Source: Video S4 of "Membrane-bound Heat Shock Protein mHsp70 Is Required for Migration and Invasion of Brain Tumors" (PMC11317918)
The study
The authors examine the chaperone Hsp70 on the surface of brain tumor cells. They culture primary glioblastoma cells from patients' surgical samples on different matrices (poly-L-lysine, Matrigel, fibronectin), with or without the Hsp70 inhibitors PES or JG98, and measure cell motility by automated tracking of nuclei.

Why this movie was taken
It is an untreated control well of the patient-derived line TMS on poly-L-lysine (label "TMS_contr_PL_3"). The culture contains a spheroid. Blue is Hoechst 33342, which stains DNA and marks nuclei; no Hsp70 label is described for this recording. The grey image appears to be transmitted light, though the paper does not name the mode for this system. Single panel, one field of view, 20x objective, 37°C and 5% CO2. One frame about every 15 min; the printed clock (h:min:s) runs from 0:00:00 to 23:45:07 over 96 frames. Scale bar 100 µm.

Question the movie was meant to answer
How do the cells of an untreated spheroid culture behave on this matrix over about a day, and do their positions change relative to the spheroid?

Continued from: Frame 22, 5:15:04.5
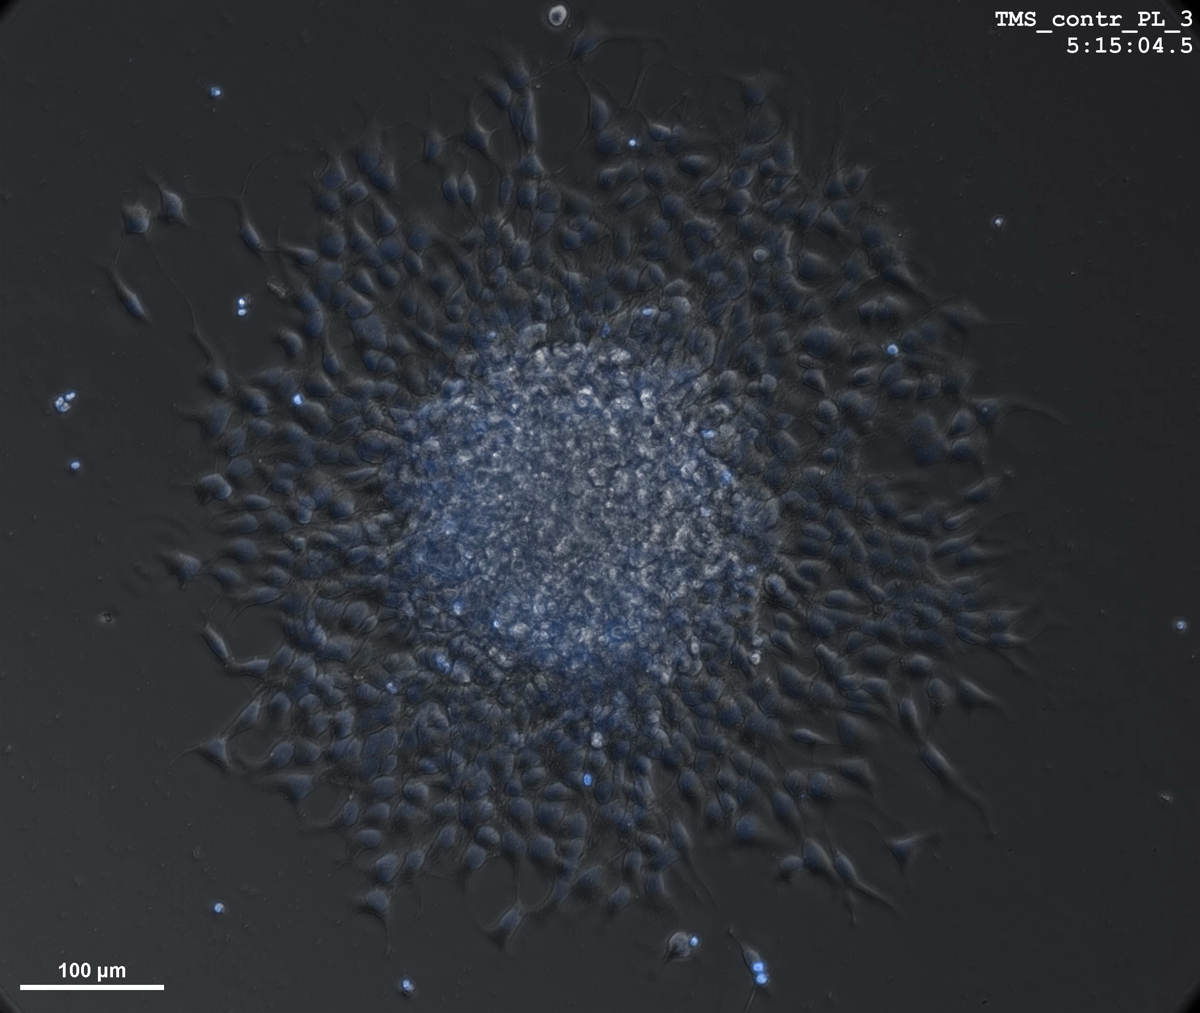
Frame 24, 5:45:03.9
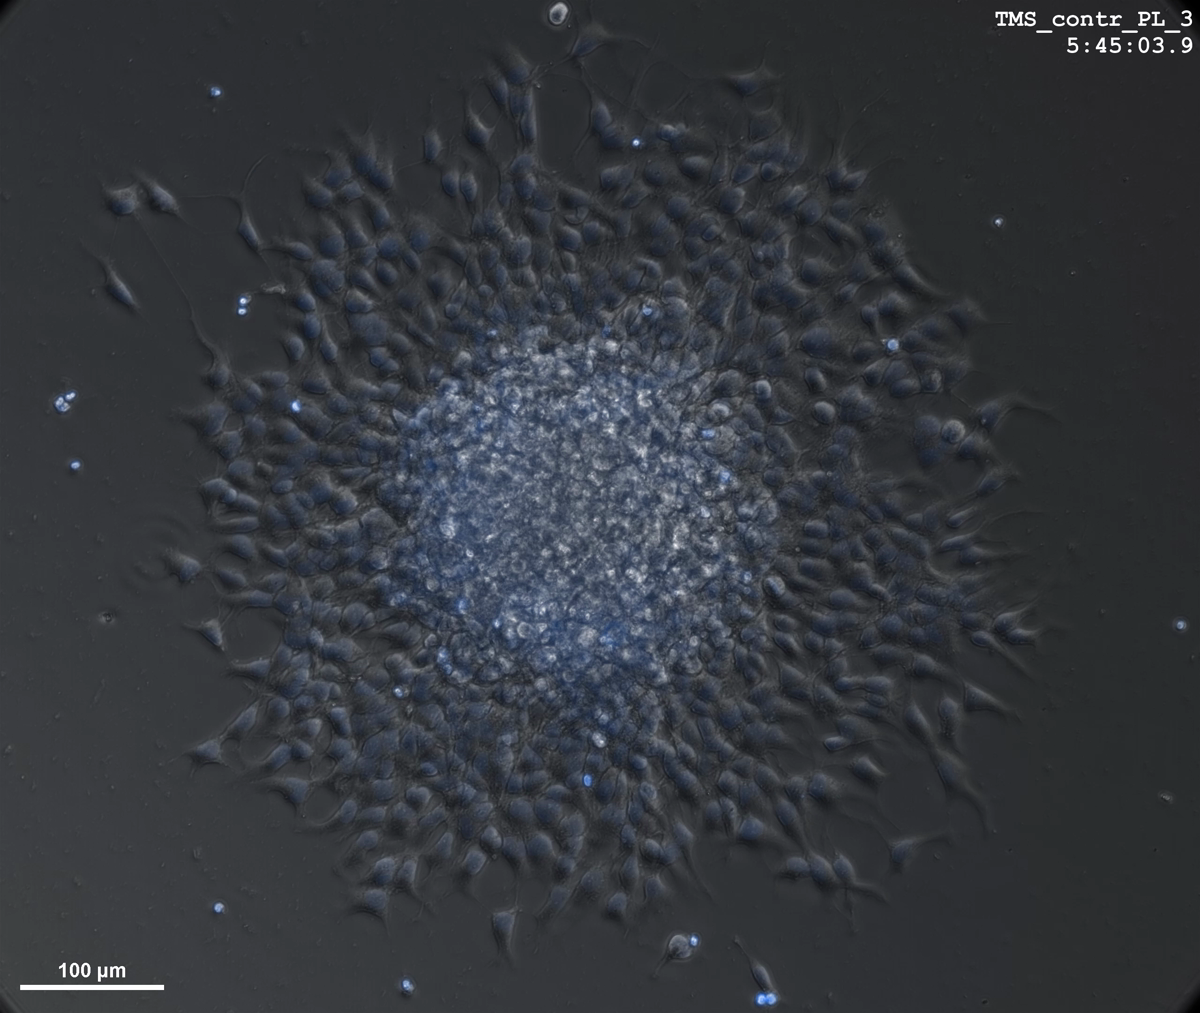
The colony keeps releasing rim cells unevenly, with little change in core extent over this half hour. At the upper left, the two leading cells advance roughly 11–16 µm outward and stay close together, and a long process still runs back to the ring. The spindle cell behind them also moves about 9 µm outward, but its link to the pair is no longer visible and its process now points over open substrate. Linked cells can therefore separate again, suggesting that such contacts are transient. A focus change could hide a thin strand, however.

At the lower rim, the paired condensed nuclei move about 22 µm outward, mostly in the first 15 minutes, and turn from end-on to crosswise at the spindle cell's tip. The cell body advances less, so the debris is probably being pulled by its leading process.

In the outer right ring, one cell is now round and refractile after the last 15 minutes. It may be entering mitosis, but weakening adhesion would look similar.

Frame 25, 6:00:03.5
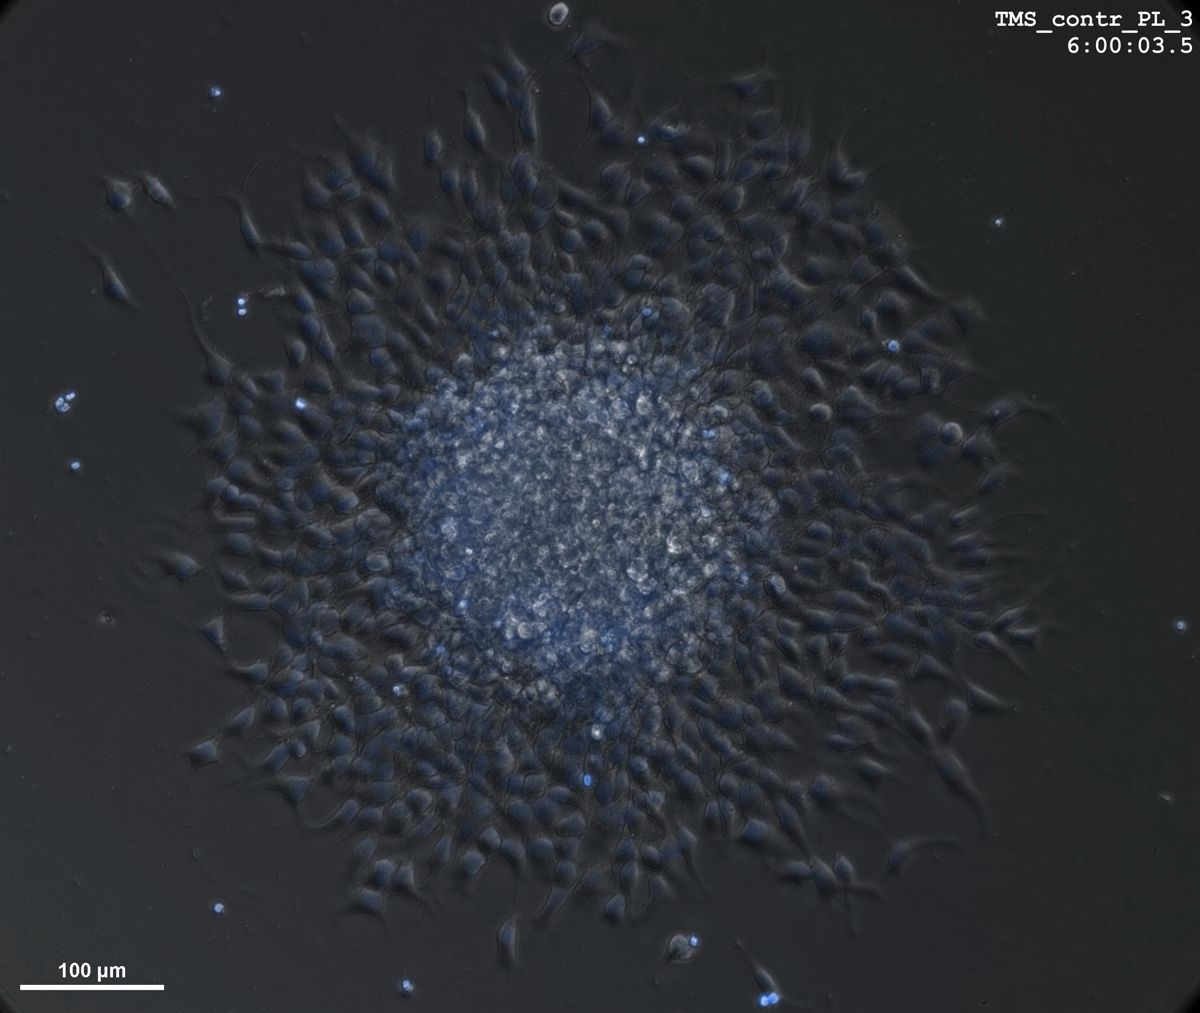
The colony is between steps: most rim cells hold or shift only a few micrometres, and the core keeps its extent. At the upper left, the two leading cells slow to about 4–6 µm outward, and a long process still runs back toward the ring. The paired condensed nuclei at the lower rim move only about 2 µm, so the pull that shifted them has eased. Such pauses fit the stop-and-go migration seen earlier, probably while adhesions mature or rear attachments hold.

Probing continues without much travel. On the left rim, one cell narrows into a spindle pointing outward with its body almost in place, and a triangular neighbour slips about 4 µm back toward the ring, perhaps because contraction of its rear exceeded its frontal grip. A cell at the lower rim lengthens and advances about 7 µm.

The round cell in the outer right ring remains undivided after another 15 minutes, so mitosis is still unproven. The core's changed texture follows a focus shift and says nothing about its cells.

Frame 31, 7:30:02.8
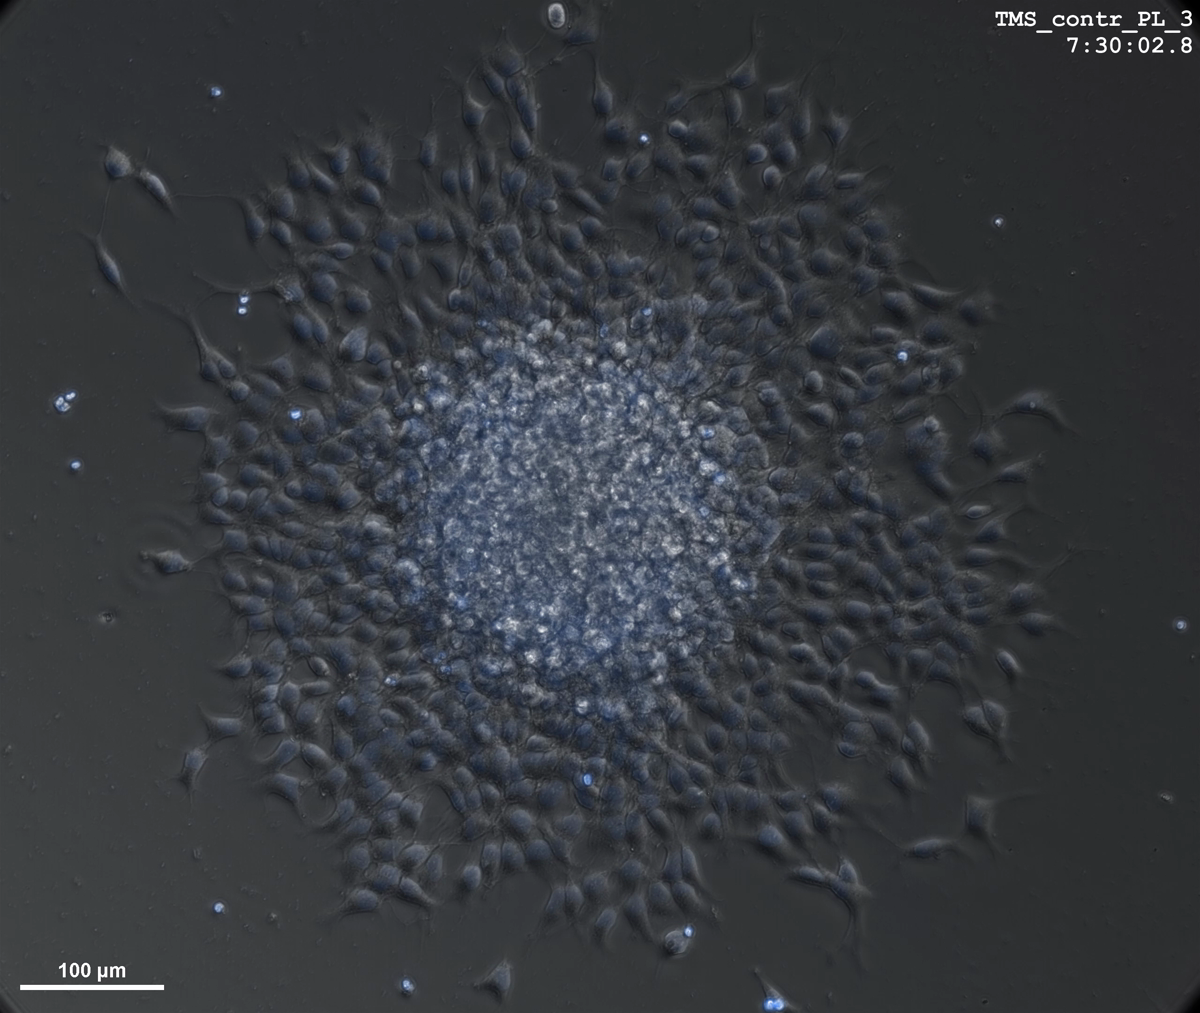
The colony's spreading resumes after the pause, with a few rim cells making long outward moves while the core keeps its extent. At the lower rim, one spindle cell advances about 25 µm and is now separate from the ring. At the lower right, a cell moves roughly 30 µm outward, broadens and becomes polygonal, and another at the right rim advances about 20 µm.

At the upper left, one leading cell moves outward and partly back, for a net shift of about 13 µm, while its partner hardly moves but keeps a thin process to the ring. The spindle cell behind shifts only a few micrometres, yet a thin process joins it to the pair again, supporting transient contacts. The long process from the ring has shortened greatly, probably through lost adhesion and contraction. On the left rim, the triangular cell seems to have rejoined the ring, so movement remains mixed.

The round cell in the outer right ring becomes lobed at 7:00 and separates into two bodies by 7:15, which then flatten side by side. Another, close to the core's right margin, divides at 6:30. Both rounded phases lasted over an hour, so rounding without daughters for that long does not exclude mitosis.

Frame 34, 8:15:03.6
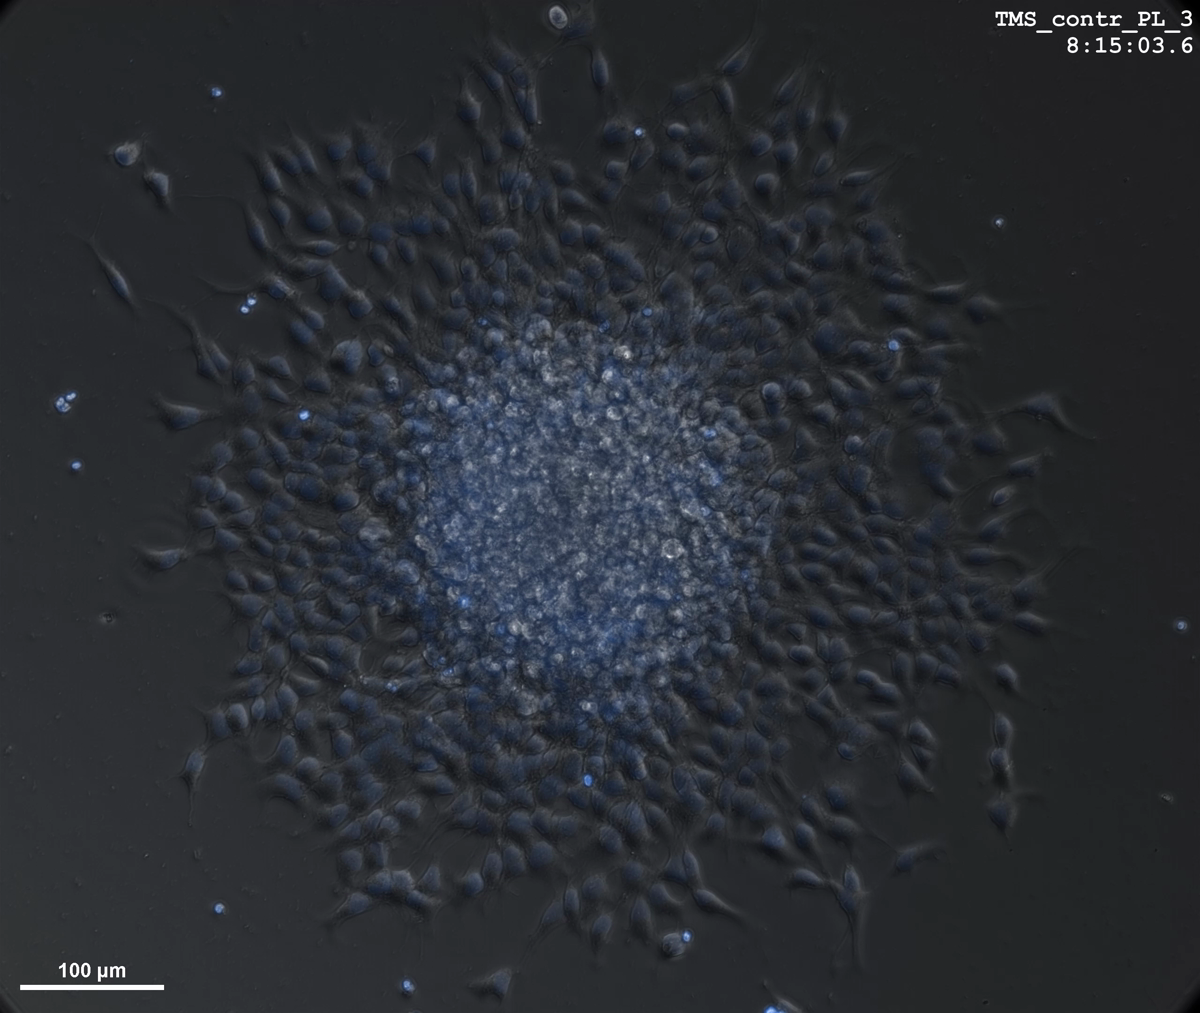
Movement at the colony's edge is now more mixed than outward: escaped cells turn back or gather while the core keeps its extent. At the upper left, the leading cell first edges outward, then reverses about 13 µm in the last 15 minutes and becomes rounder and refractile. It may have lost adhesion or be preparing to divide. The spindle cell slips about 15 µm back toward the ring and its link to the pair is gone, again suggesting that contacts are transient.

At the lower right, a broad polygonal cell, or overlapping pair, stretches out and resolves into two bodies. The cell beyond drifts back to them, making a file of three. Mutual adhesion probably favours such gathering, though division is not excluded.

Just outside the core's lower-left margin, a small bare gap opens among the cells, so they are bound loosely enough to part. Left of the core, a refractile cell swells and broadens, possibly dividing, but no daughters are resolved.

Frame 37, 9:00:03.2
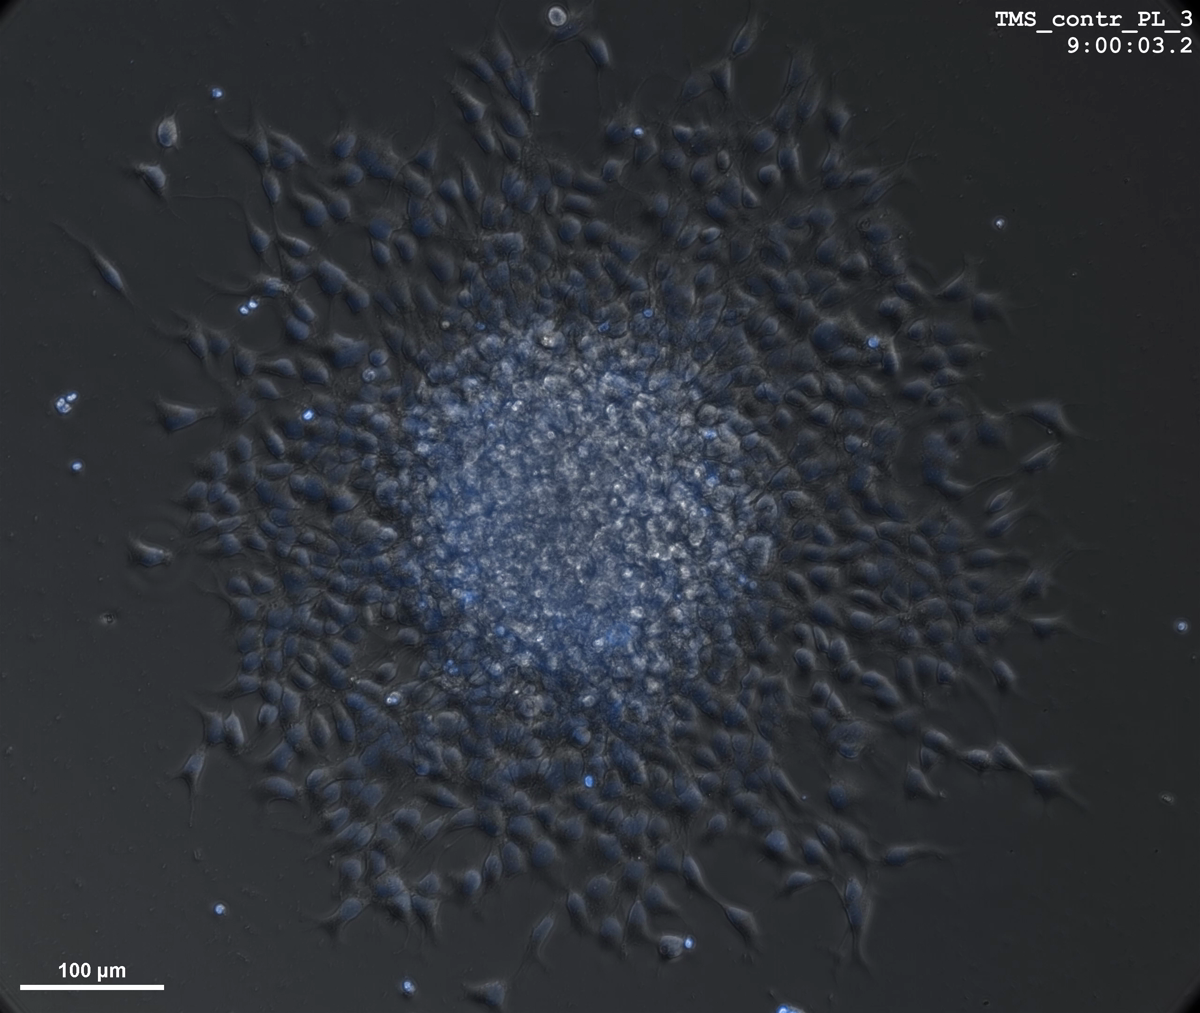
The colony edge returns to mostly outward movement, though not in every cell, while the core keeps its extent. At the lower right, the gathered file swings into a chain pointing away from the ring. Its outermost cell moves roughly 40 µm to lead it, and the followers stay aligned behind, so adhesion between these cells probably survives migration. At the lower rim, a spindle cell advances about 25 µm, trailing a process toward the ring, and two cells at the top step out about 15 µm.

The rounded cell at the upper left travels about 30 µm along the rim and back toward the ring, passing its nearly stationary partner. Such travel without division makes mitosis less likely and favours reduced adhesion with continued motility. The nearby spindle cell extends its process over bare substrate with little body movement, so protrusion alone need not produce displacement.

The condensed spot in the right ring drifts about 15 µm toward the core, probably carried by cells beneath it. The small gap beside the core persists.

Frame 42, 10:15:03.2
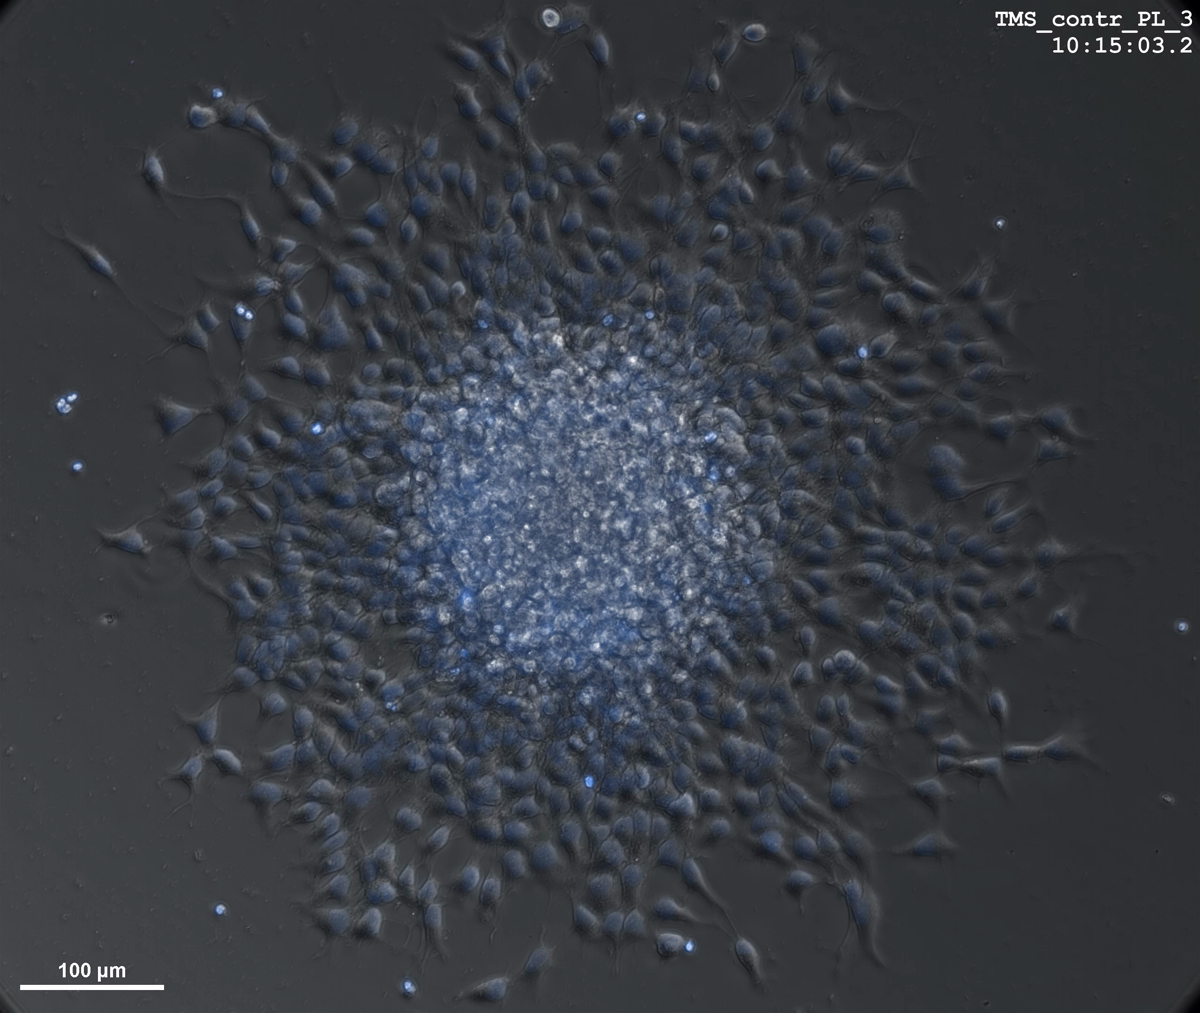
The colony edge is now both sending cells out and drawing strays back into contact, while the core keeps its extent. At the upper left, the rounded cell pauses about half an hour, then travels roughly 25 µm to reach the ring's rim cells. It shows no daughters and spreads again, so its rounding was not an ordinary mitosis. Its partner remains joined to a ring cell by a curved process about 65 µm long, which has held since about 4:45 while both ends moved little. Some contacts at this edge are therefore lasting tethers, although others come and go.

Elsewhere, the spindle cell at this edge and a left-rim cell advance about 15 µm outward, and one at the lower rim about 25 µm. The lower-right chain straightens as its lead cell swings sideways, but stays linked, supporting durable adhesion there.

A top-rim spindle cell has rounded almost in place, and in the lower-right ring a cell rounds up against a smaller neighbour from about 10:00. Either could be mitotic, but no division is resolved. The gap beside the core narrows, probably as neighbours spread into it, though focus varies.

